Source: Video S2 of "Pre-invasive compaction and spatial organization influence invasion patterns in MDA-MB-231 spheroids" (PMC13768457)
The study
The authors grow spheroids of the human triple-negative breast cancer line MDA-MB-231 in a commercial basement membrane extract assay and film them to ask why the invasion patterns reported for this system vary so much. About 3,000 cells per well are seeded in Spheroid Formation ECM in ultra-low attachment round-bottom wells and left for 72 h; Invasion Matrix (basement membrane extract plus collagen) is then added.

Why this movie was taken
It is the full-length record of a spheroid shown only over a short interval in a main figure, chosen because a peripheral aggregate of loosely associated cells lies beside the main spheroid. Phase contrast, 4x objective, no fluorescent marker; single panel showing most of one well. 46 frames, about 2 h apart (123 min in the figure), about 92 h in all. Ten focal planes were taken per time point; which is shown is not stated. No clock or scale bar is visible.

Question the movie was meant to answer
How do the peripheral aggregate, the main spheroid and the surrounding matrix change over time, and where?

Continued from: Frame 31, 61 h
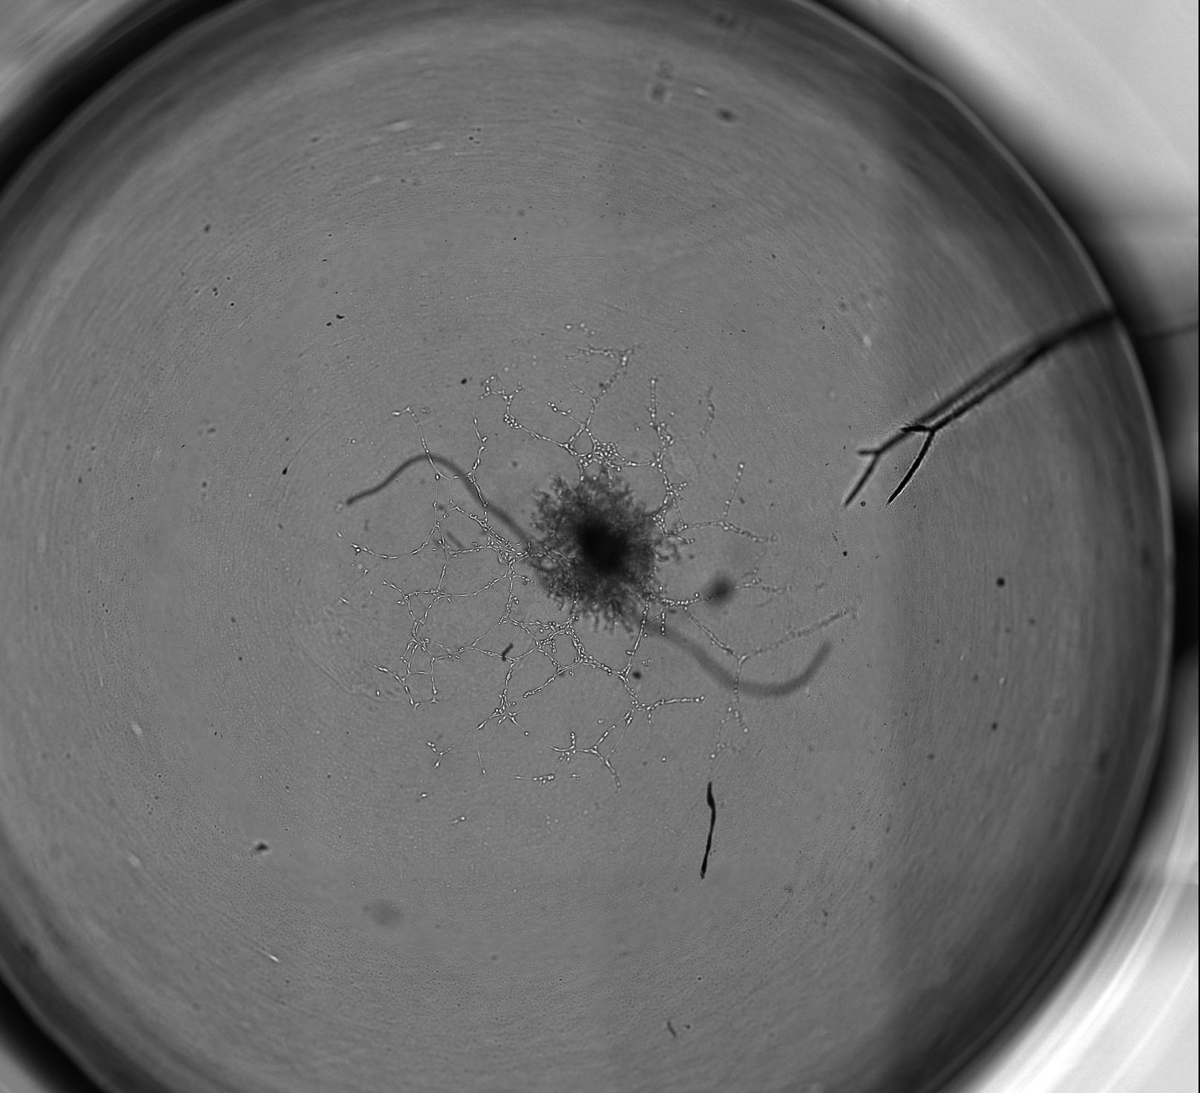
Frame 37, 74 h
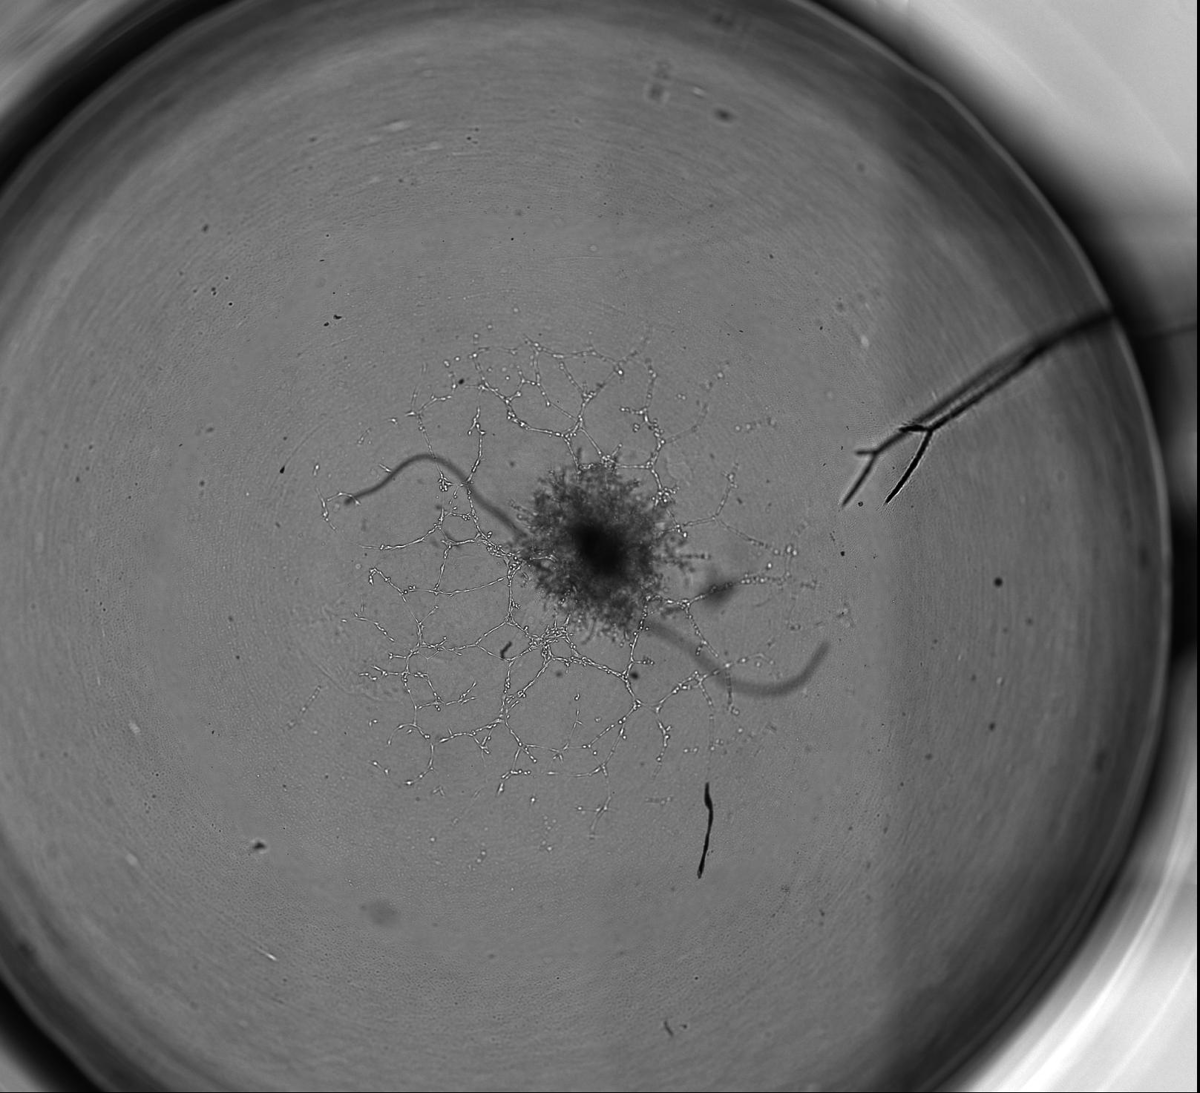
The invading cells are now knitting separate chains into a wider network while the front gains unevenly. Above the spheroid, chains that ended separately at 61 h have become linked by cross-strands into outer arches, but the front there advances only about 30 µm. The largest gain, roughly 150 µm, is beneath the spheroid and on the former aggregate's side, where dispersed cells lead and the branches and isolated groups behind them have joined into new loops. The inner loops persist, and the aggregate's side keeps the furthest invaders, about 900 µm from the spheroid's centre against about 600 µm on the opposite side.

Outer strands remain temporary. The long strand on the lower opposite side stays visible until about 70 h, then leaves scattered cells, probably through lost contacts or movement out of focus. Nearby, the forked strand's lower arm gathers rounded cells at its tip, which may be dividing, retracting or pausing.

The spheroid's fringe has widened again around its opaque core, consistent with continued loosening and perhaps proliferation. The hooked particle, now framed by stable chains, has moved about 36 µm in all, almost straight toward the spheroid. The filament still shows no inward pull, so matrix displacement is seen only locally.

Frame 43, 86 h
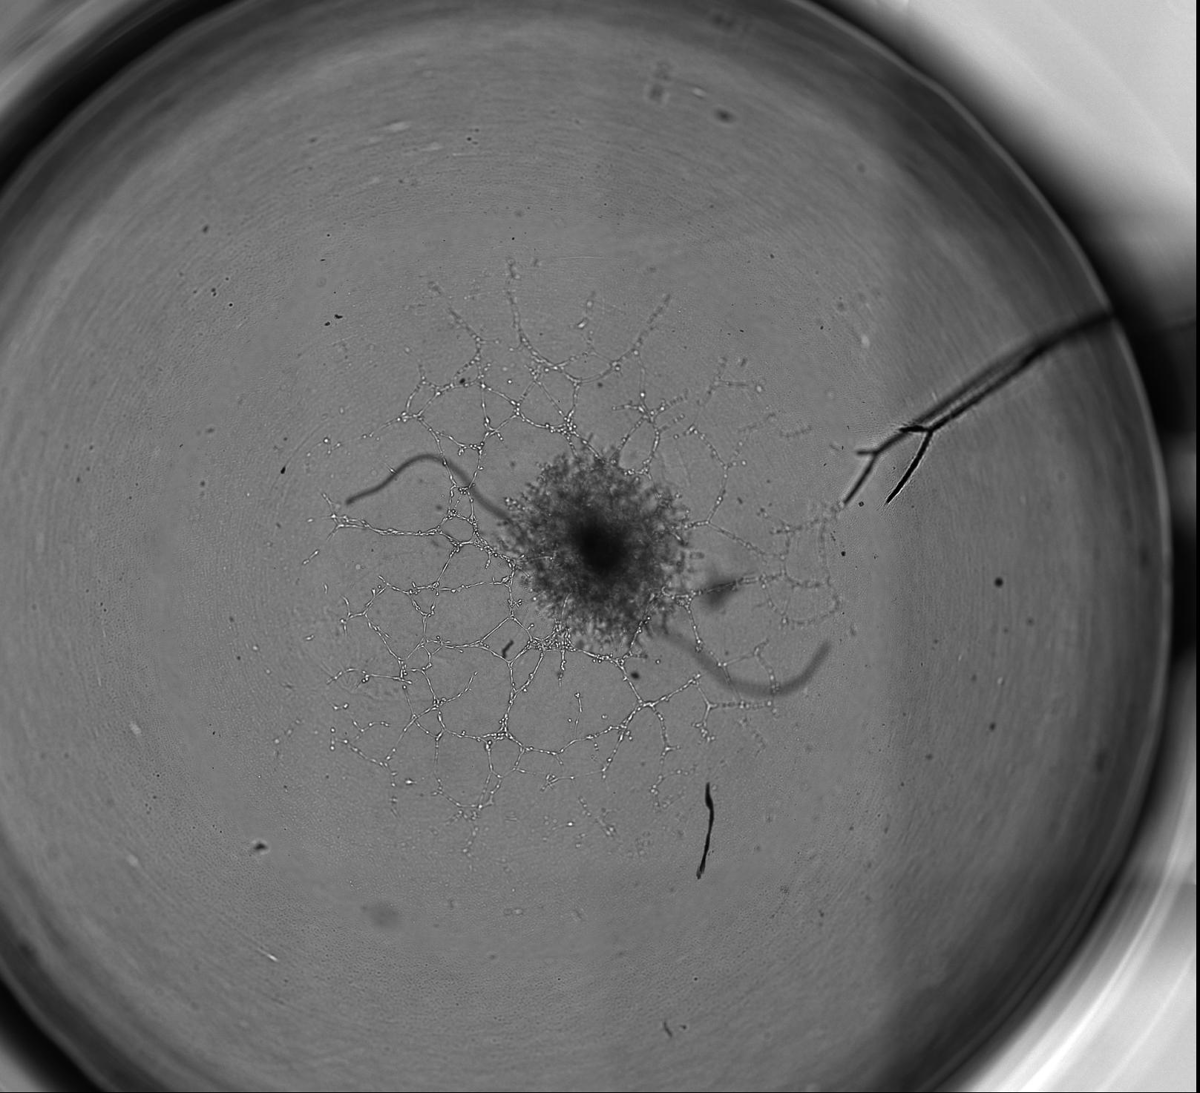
The tumour cells are extending the network again and consolidating it behind the front. On the side opposite the former aggregate, a chain pushes outward between 74 and 82 h, then stops close to the forked line's tip, with cells still there at 86 h. The line does not shift, so either the cells exert too little force on it or it is anchored or in another plane. It may be a physical obstacle, but pausing is also possible.

Above the spheroid, long radial strands have sprouted from the junctions of the outer arch seen at 74 h, carrying the front about 110 µm further. The main arch remains beneath them, although some links beside it have opened, so a cross-linked junction probably serves as a base that supplies cells to new outward tracks. Toward the filament's end on the former aggregate's side and beneath the spheroid, chains now occupy areas that held mostly scattered cells, consistent with followers catching up.

The spheroid's fringe is wider and fuller around its dark core, so loosening and probably division still supply invaders. The hooked particle gains only a few micrometres, to about 40 µm in all, so local displacement is slowing although cells remain beside it. The filament again shows no inward pull.

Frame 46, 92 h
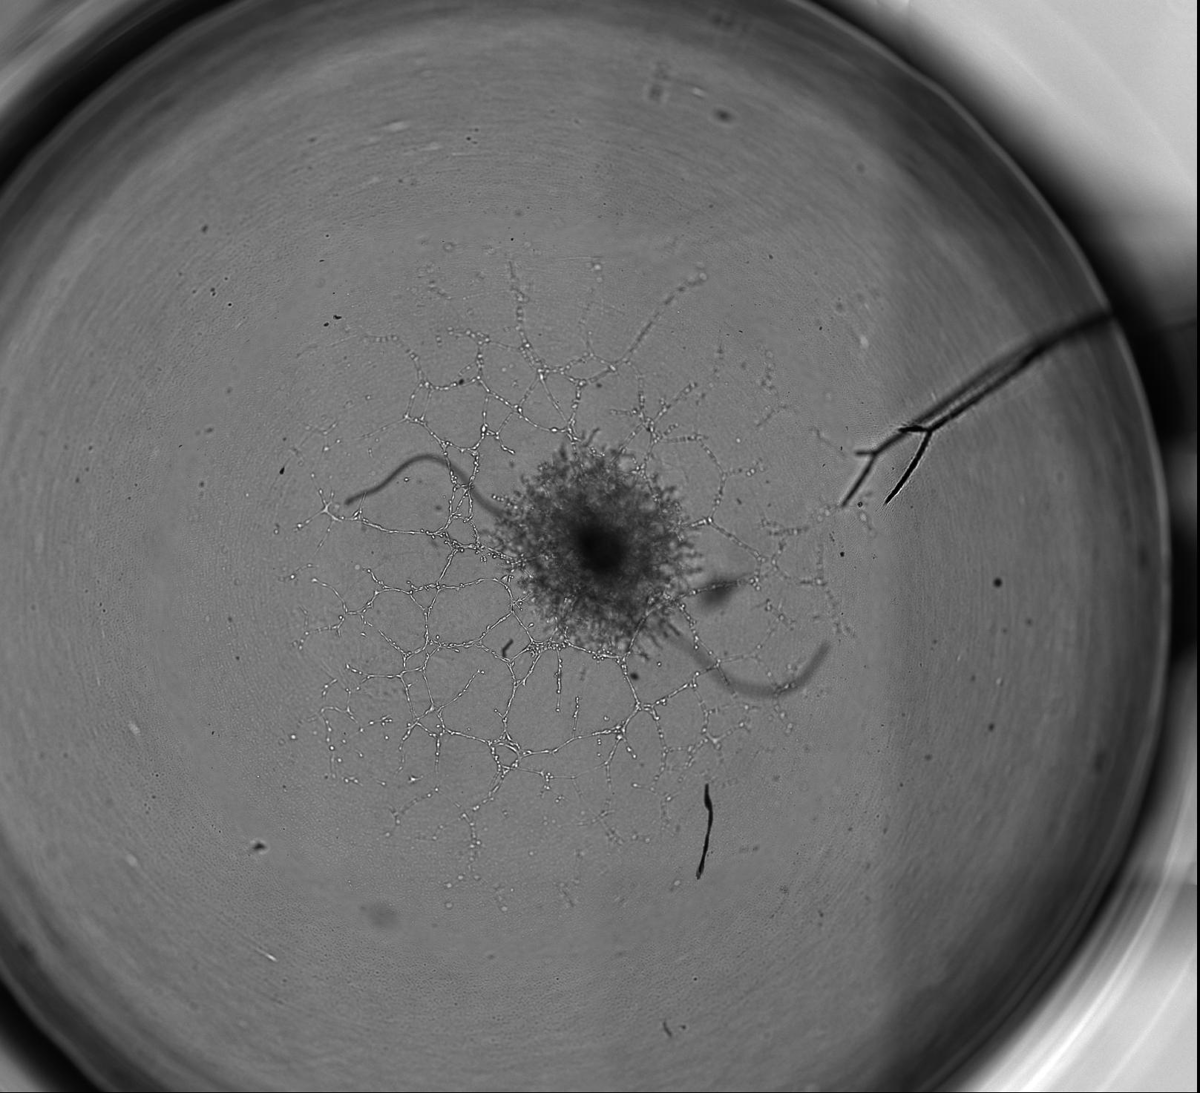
The tumour cells are still invading at the end of the film, with the outer front advancing while the inner network holds. Above the spheroid, radial strands carry the front out by up to about 80 µm, and beneath it dispersed cells move out somewhat further. Inner loops on the former aggregate's side and beneath the spheroid keep their main junctions, as expected if cells reuse remodelled tracks.

Peripheral links keep turning over: a loop opposite the aggregate loses its lower arm, leaving a trailing strand. Near the forked line, a few cells now lie just past its tip, so it is not a complete barrier; the earlier stop was more likely a pause or a detour.

The fringe is slightly broader, so the rim probably still supplies invaders. Invasion is all-round, yet the former aggregate's side still holds the furthest cells, about 1 mm from the spheroid's centre against about 0.8 mm opposite, so the early directional start has left a lasting, though proportionally shrinking, bias. The hooked particle ends about 42 µm from where it began, nearly all of it toward the spheroid. The unmoved filament and line show no contraction of the whole gel, but they may lie outside the plane that the cells pull on.

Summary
MDA-MB-231 cells, weakly cadherin-bound in other work, leave the spheroid by migrating into an integrin-binding matrix, probably by traction and proteolysis. At 0 h an opaque main spheroid lay beside a loose aggregate of rounded cells, with no invasion. The aggregate contracted toward the spheroid over the first 6-8 h, and by 12 h its cells led invasion as thin strands. By 25 h it was no longer distinct and the spheroid's own rim was sending out chains. By 49 h invasion was all-round but uneven, furthest on the former aggregate's side. From 61 to 92 h the inner chains joined into loops, many of which persisted, while outer links opened, broke and re-formed as the front advanced unevenly.

Meanwhile a dense radial fringe grew around the dark core, from almost nothing to about three times the starting spheroid diameter at 92 h. Invading cells ended roughly 0.8-1 mm from the centre, several starting diameters out. Migration probably explains most of this spread; division may contribute but cannot be measured here.

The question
For the cells the movie answers clearly. The aggregate compacts first (0 to 8 h), then invades (from 6-8 h), and loses its identity by 25 h. The fronts were then nearly level, but the aggregate's side pulled ahead again: the furthest cells lay about 750 µm from the centre there against 540 µm opposite at 49 h, and 1,000 against 780 µm at 92 h. The spheroid loosens into a fringe and an all-round network. Without labels, the film cannot show which later invaders came from the aggregate, so the lasting bias may come from its cells or from the matrix on that side.

For the matrix the answer is partial. A hooked particle on the aggregate's side moves about 42 µm over 92 h, almost straight toward the spheroid, while blurred specks and the long filament are not drawn in; those may lie in other planes. Matrix displacement is thus likely, but shown mainly at one place.

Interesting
First, cells invade in two forms: a dense fringe that widens steadily and sparse chains that run far ahead. Chains stay sharp where the fringe is blurred, so the two probably lie at different depths. The authors' focal series of another spheroid at 94 h supports this: laterally spread, web-like chains are sharp in low planes and the fringe sharpens higher up. I am fairly sure of the two forms, moderately of the depth difference. Confocal imaging of labelled cells and collagen could show whether chains follow the gel-well interface.

Second, the hooked particle moved about 13 µm before cells reached it at 33-35 h, fastest from about 37 to 68 h with chains beside it, then slower. Early pull through the matrix followed by added local traction or dragging would explain this; confidence is moderate because it is one particle. The authors report centripetal matrix displacement in companion films, and tumour spheroids elsewhere contract collagen before invading (PMC4896628) and orient its fibres up to five radii away (PMC4773852). Embedded beads, with and without blebbistatin, would test it.

Third, inner loops outlast outer ones, and arch junctions above the spheroid later gave rise to new radial strands, suggesting that repeated cell traffic stabilises tracks and turns junctions into branching points. Confidence is moderate for the pattern, low for the mechanism. Collagen reflection imaging with protease inhibitors, or ablation of chains to see whether followers reuse empty tracks, would test it.

